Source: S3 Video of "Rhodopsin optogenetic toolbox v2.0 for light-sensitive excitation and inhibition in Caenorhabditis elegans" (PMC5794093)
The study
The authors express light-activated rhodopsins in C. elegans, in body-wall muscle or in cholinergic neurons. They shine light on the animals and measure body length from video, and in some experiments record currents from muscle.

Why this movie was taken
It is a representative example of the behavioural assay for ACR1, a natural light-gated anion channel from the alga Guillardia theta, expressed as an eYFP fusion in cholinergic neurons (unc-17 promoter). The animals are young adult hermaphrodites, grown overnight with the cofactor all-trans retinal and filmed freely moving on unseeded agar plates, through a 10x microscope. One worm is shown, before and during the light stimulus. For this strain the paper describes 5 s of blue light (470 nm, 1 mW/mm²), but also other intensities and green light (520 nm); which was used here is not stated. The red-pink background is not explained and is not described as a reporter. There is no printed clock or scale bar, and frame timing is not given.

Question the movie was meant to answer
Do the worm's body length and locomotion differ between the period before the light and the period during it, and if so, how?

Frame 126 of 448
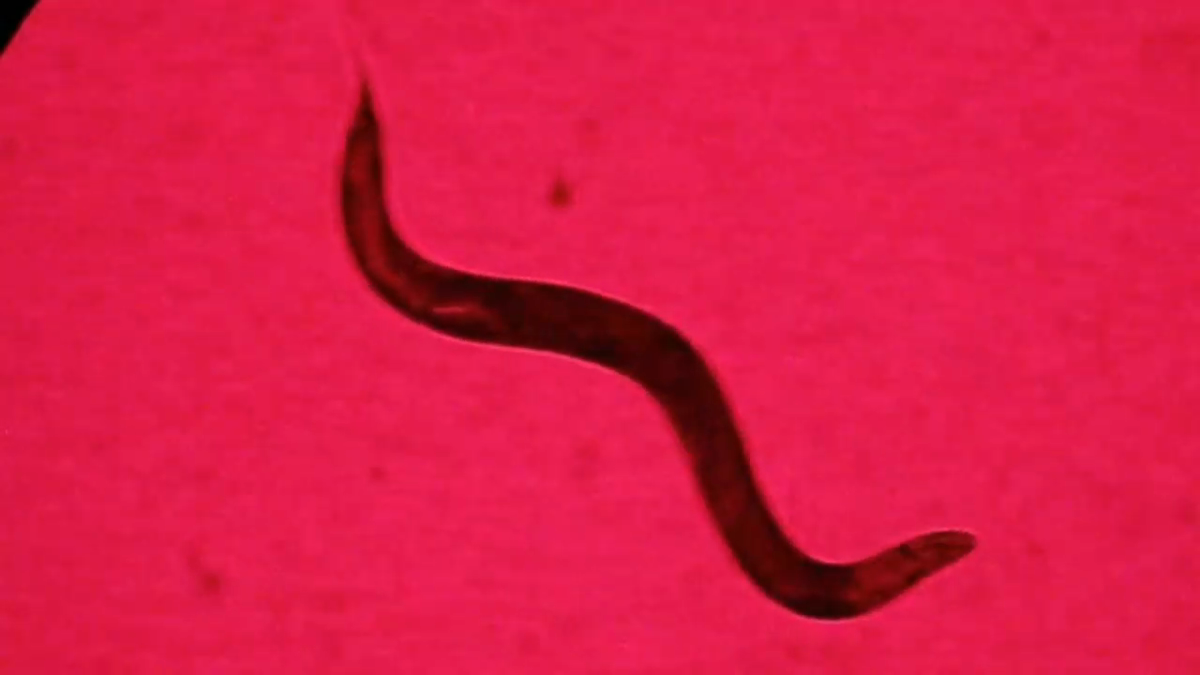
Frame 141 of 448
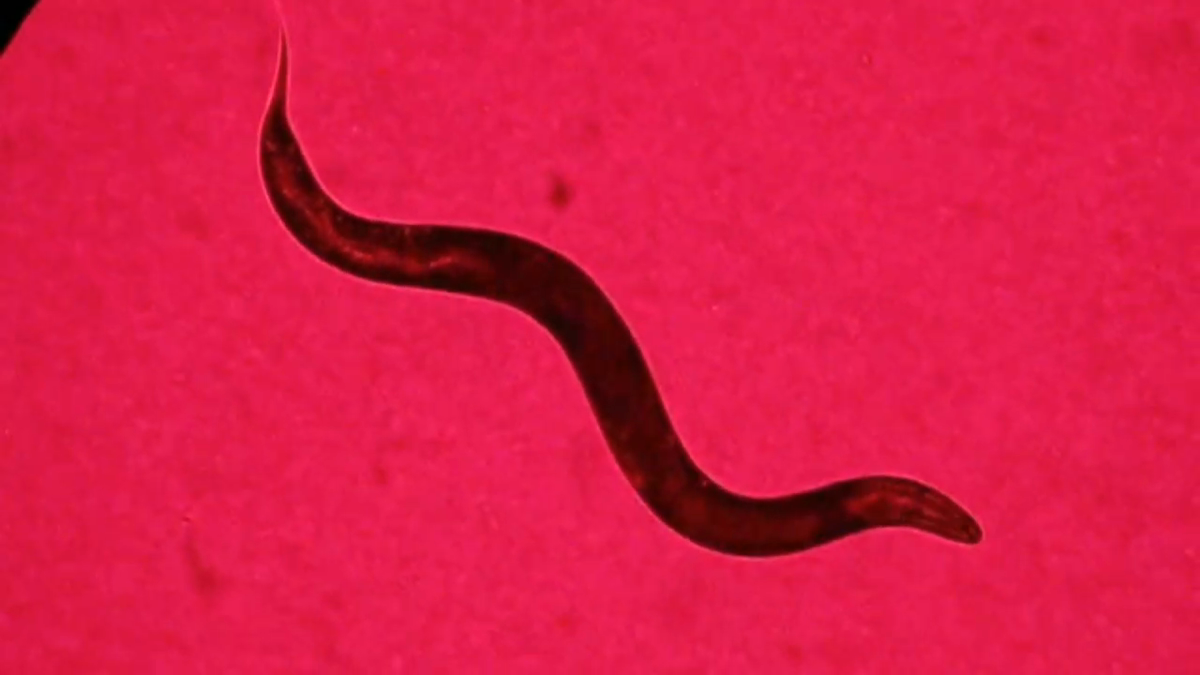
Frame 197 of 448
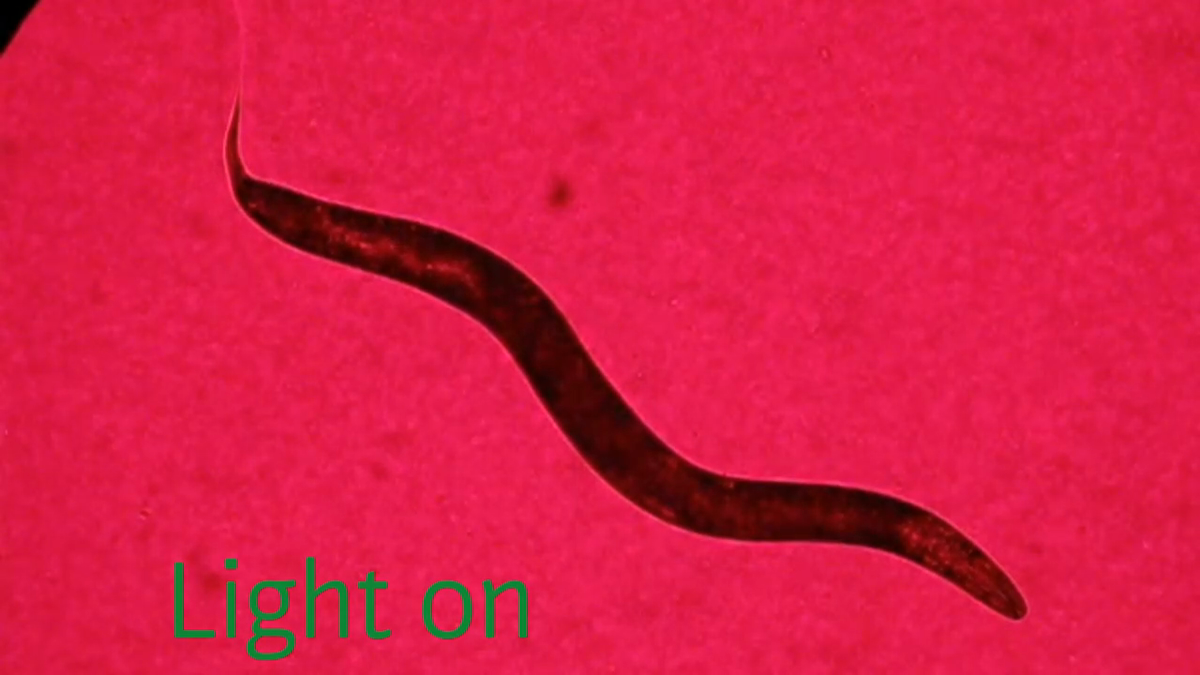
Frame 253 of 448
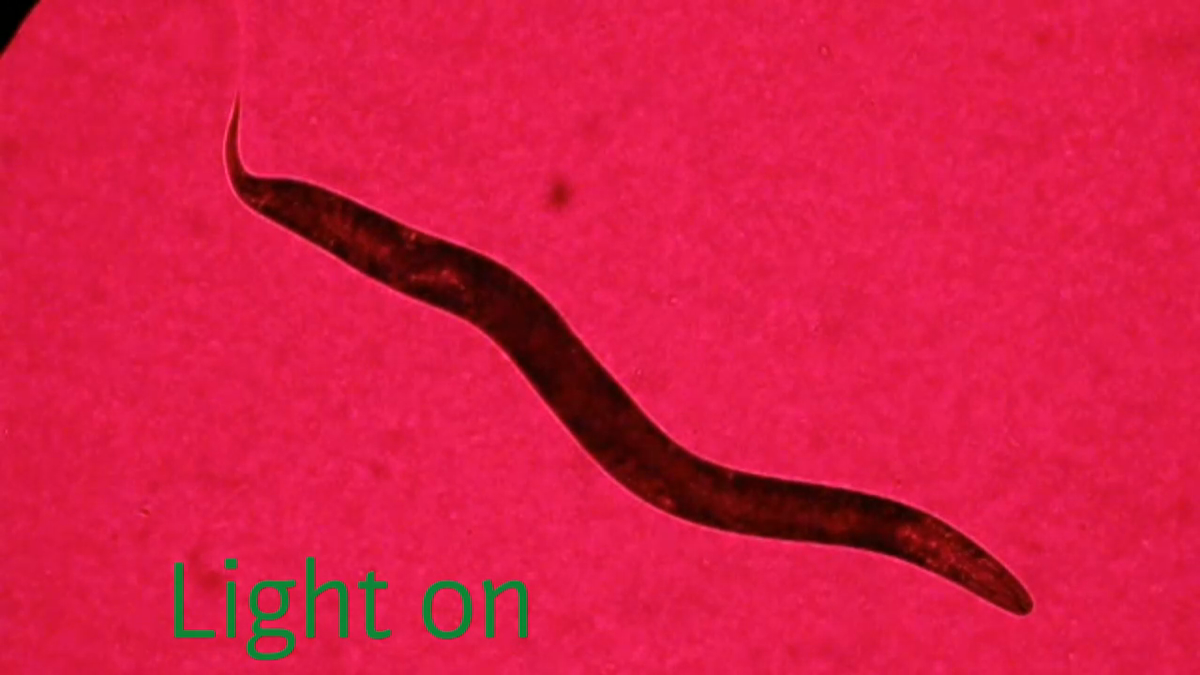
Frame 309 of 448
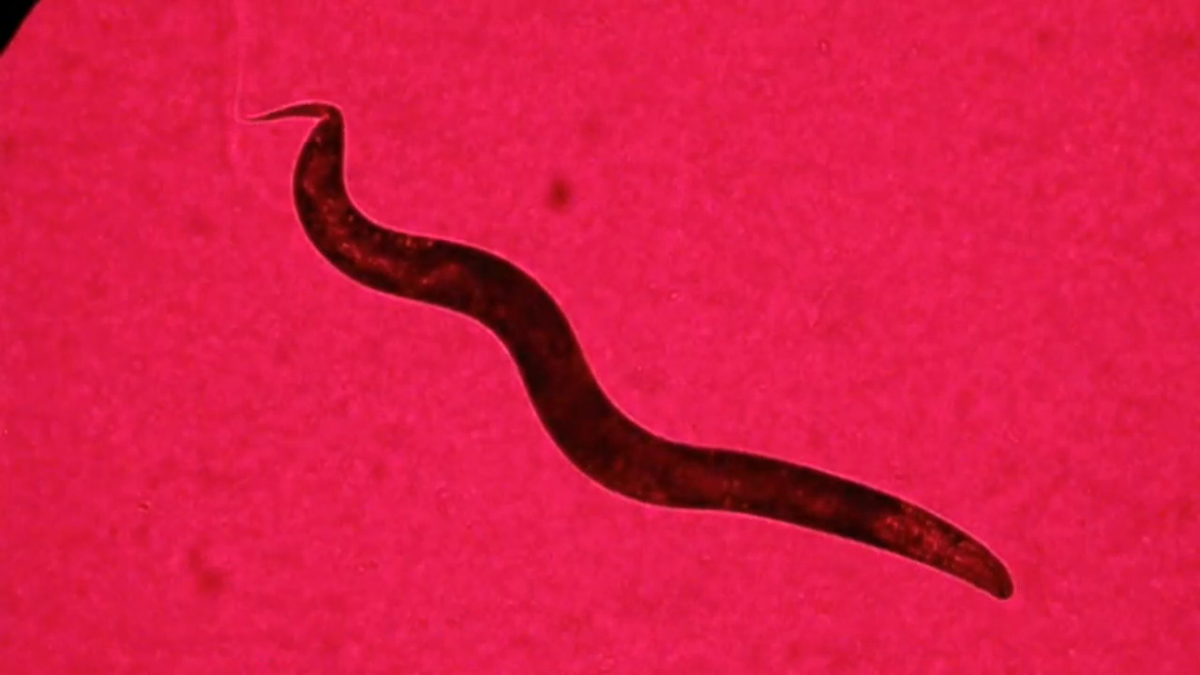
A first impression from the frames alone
Posterior body contracts lengthwise while the front of the same worm is paralysed and elongated. Seen: after the crawling wave stops, the tail base draws headward, the tail end becomes blunt, and the rear fifth shortens by nearly 20% (measured in the notes) with little bending. The front stays 8-9% longer. Known: losing acetylcholine should slacken dorsal and ventral muscle along the whole body. The defecation programme's posterior contraction is triggered by intestinal protons acting on muscle and needs no motor neuron. Inference: a defecation-type contraction may be unmasked against a silent motor background. Alternatives are posterior cholinergic neurons that ACR1 excites because their chloride gradient is outward, or weak expression in the tail. Against defecation, the plate has no food and no expulsion is seen.

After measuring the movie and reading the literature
Paralysed worm's rear still contracts during light
In one filmed worm, while light silences its cholinergic neurons and its front lies still and stretched, the rear quarter shortens by almost a fifth on both sides at once and then lets go into a tail bend, which resembles the first step of the worm's gut-driven defecation routine; the cause is untested.

What could not be tested comes first. There is one worm, one light pulse and one contraction, with no second movie of this strain, no no-retinal control and no calcium or mutant data. Cause and light-locking are therefore open.

The contraction itself is real. When the light takes effect the worm stops and lengthens. About 0.8 s later, with the front still, the rear quarter begins to shorten. Tracked gut landmarks bring it from 274 to 224 px, 18% below its early-light length and 16% below its crawling length. Both outlines shorten by almost the same amount, the slight bend straightens and the rear widens a little, so it is a two-sided lengthwise contraction rather than a bend or an edge-detection error. The front trunk meanwhile lengthens by 5.5%, less than the first reader stated. For over a second the rear contraction cancels the elongation the assay is meant to score. It then releases unequally, one side reaching 280 px and the other 224, making a tail bend, and the worm edges backward before the light label ends.

This resembles the posterior step of defecation, described as simultaneous dorsal and ventral contraction, asymmetric relaxation into a posterior bend and associated backward movement, driven by intestinal protons acting on muscle (PMC4657007; also). Such a contraction should survive loss of cholinergic drive, which is inference. Three results count against it: the plate has no food, a condition said to stop the programme; the neck contraction expected about three seconds later is absent; and no expulsion is seen. I put it at about 55%.

The main rival, about 28%, is activity in posterior cholinergic neurons that escape silencing or are excited by the channel. Tail bending does return with the light labelled on. The symmetry speaks against ordinary locomotor output. Passive recoil is unlikely, since the rear ends well below crawling length.

The paper does not mention the event in the passages read. Its mean neuronal ACR1 curve (n=10) peaks, dips at about 1.2-2.6 s and climbs again. One worm like this in ten would explain only part of that dip. But the dip starts earlier than here, is absent from several dimmer-light ACR1 traces, weaker-light ACR2 traces also decline, and whole-body length cannot locate it. It is a hint only.

The muscle-expressed movie S2 shows no rear shortening during light with the same method; a later apparent fall follows a drifting landmark. It is a different tool in a different tissue, so a weak control.

Re-measuring rear length in the authors' ten recordings would settle whether the event is light-locked; pbo-5 mutants and no-retinal controls would separate gut from neuronal drive. This is a familiar motor pattern in an unusual setting, of moderate interest mainly because it distorts the assay's readout.

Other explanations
1. Posterior cholinergic neurons escape silencing or are excited by ACR1, about 28%. For: tail bending resumes with the label on (frames 262-300); A-type motor neurons oscillate intrinsically and can drive backward movement (PMC5780044, abstract); chloride conductance can activate cells with high internal chloride (PMC11043423, abstract); the mean ACR1 trace dips in light. Against: near-symmetric shortening with straightening is unlike a locomotor bend. Not tested: tail expression (S5a ACR1 panel appears to show the front of a worm) and neuronal activity.
2. Passive recoil of a tail held by its spike in the agar track, about 7%. Against: it ends 16% below crawling length with both edges below baseline.
3. Tilt, roll or threshold artefact, about 3%. Against: landmarks converge smoothly, rear stays in focus and widens slightly. Projected area falls about 16%, which a 3% widening does not offset; depth is not measured.
4. Other light-evoked contraction, about 7%. No no-retinal movie to test it.

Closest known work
Nearest opened: PMC4657007: pBoc is symmetric, releases asymmetrically into a posterior bend, goes with backward motion, and acts through intestinal protons. Same shape; it differs in that most data are L4 larvae with intact signalling and an aBoc following. What is left as new: one example of the same shape during optogenetic silencing of cholinergic neurons, off food, masking the elongation readout.
PMC9374441 (opened): proton-gated PBO-5/PBO-6 triggers pBoc; mechanism only.
PMC10349088, PMC9120479 (opened): aBoc begins about 3 s after pBoc and involves AVL; not seen here.
PMC6536681 (opened): GtACR1/2 in C. elegans neurons, about 5% elongation and paralysis; no rear contraction in passages returned.
PMC3397962 (opened): pumps in unc-17 neurons stop movement; no rear contraction in passages returned.
PMC5736584 (opened): states the programme is not executed without food.
PMC5780044, PMC11043423: abstracts only.

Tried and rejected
Mask-end length alone was replaced by landmark tracking. One-sided bending was tested with edge lengths and rejected. Repeated frames: none by frame difference after frame 1. Neck contraction and expulsion were looked for and not seen, which counts against defecation; the hair-like projection after frame 330 looks like the folded-back tail whip. Post-light shortening (880 px at frame 334) could be rebound or an anterior step and is not interpreted. Searches for pBoc in paralysed worms or during optogenetic silencing returned no direct report.

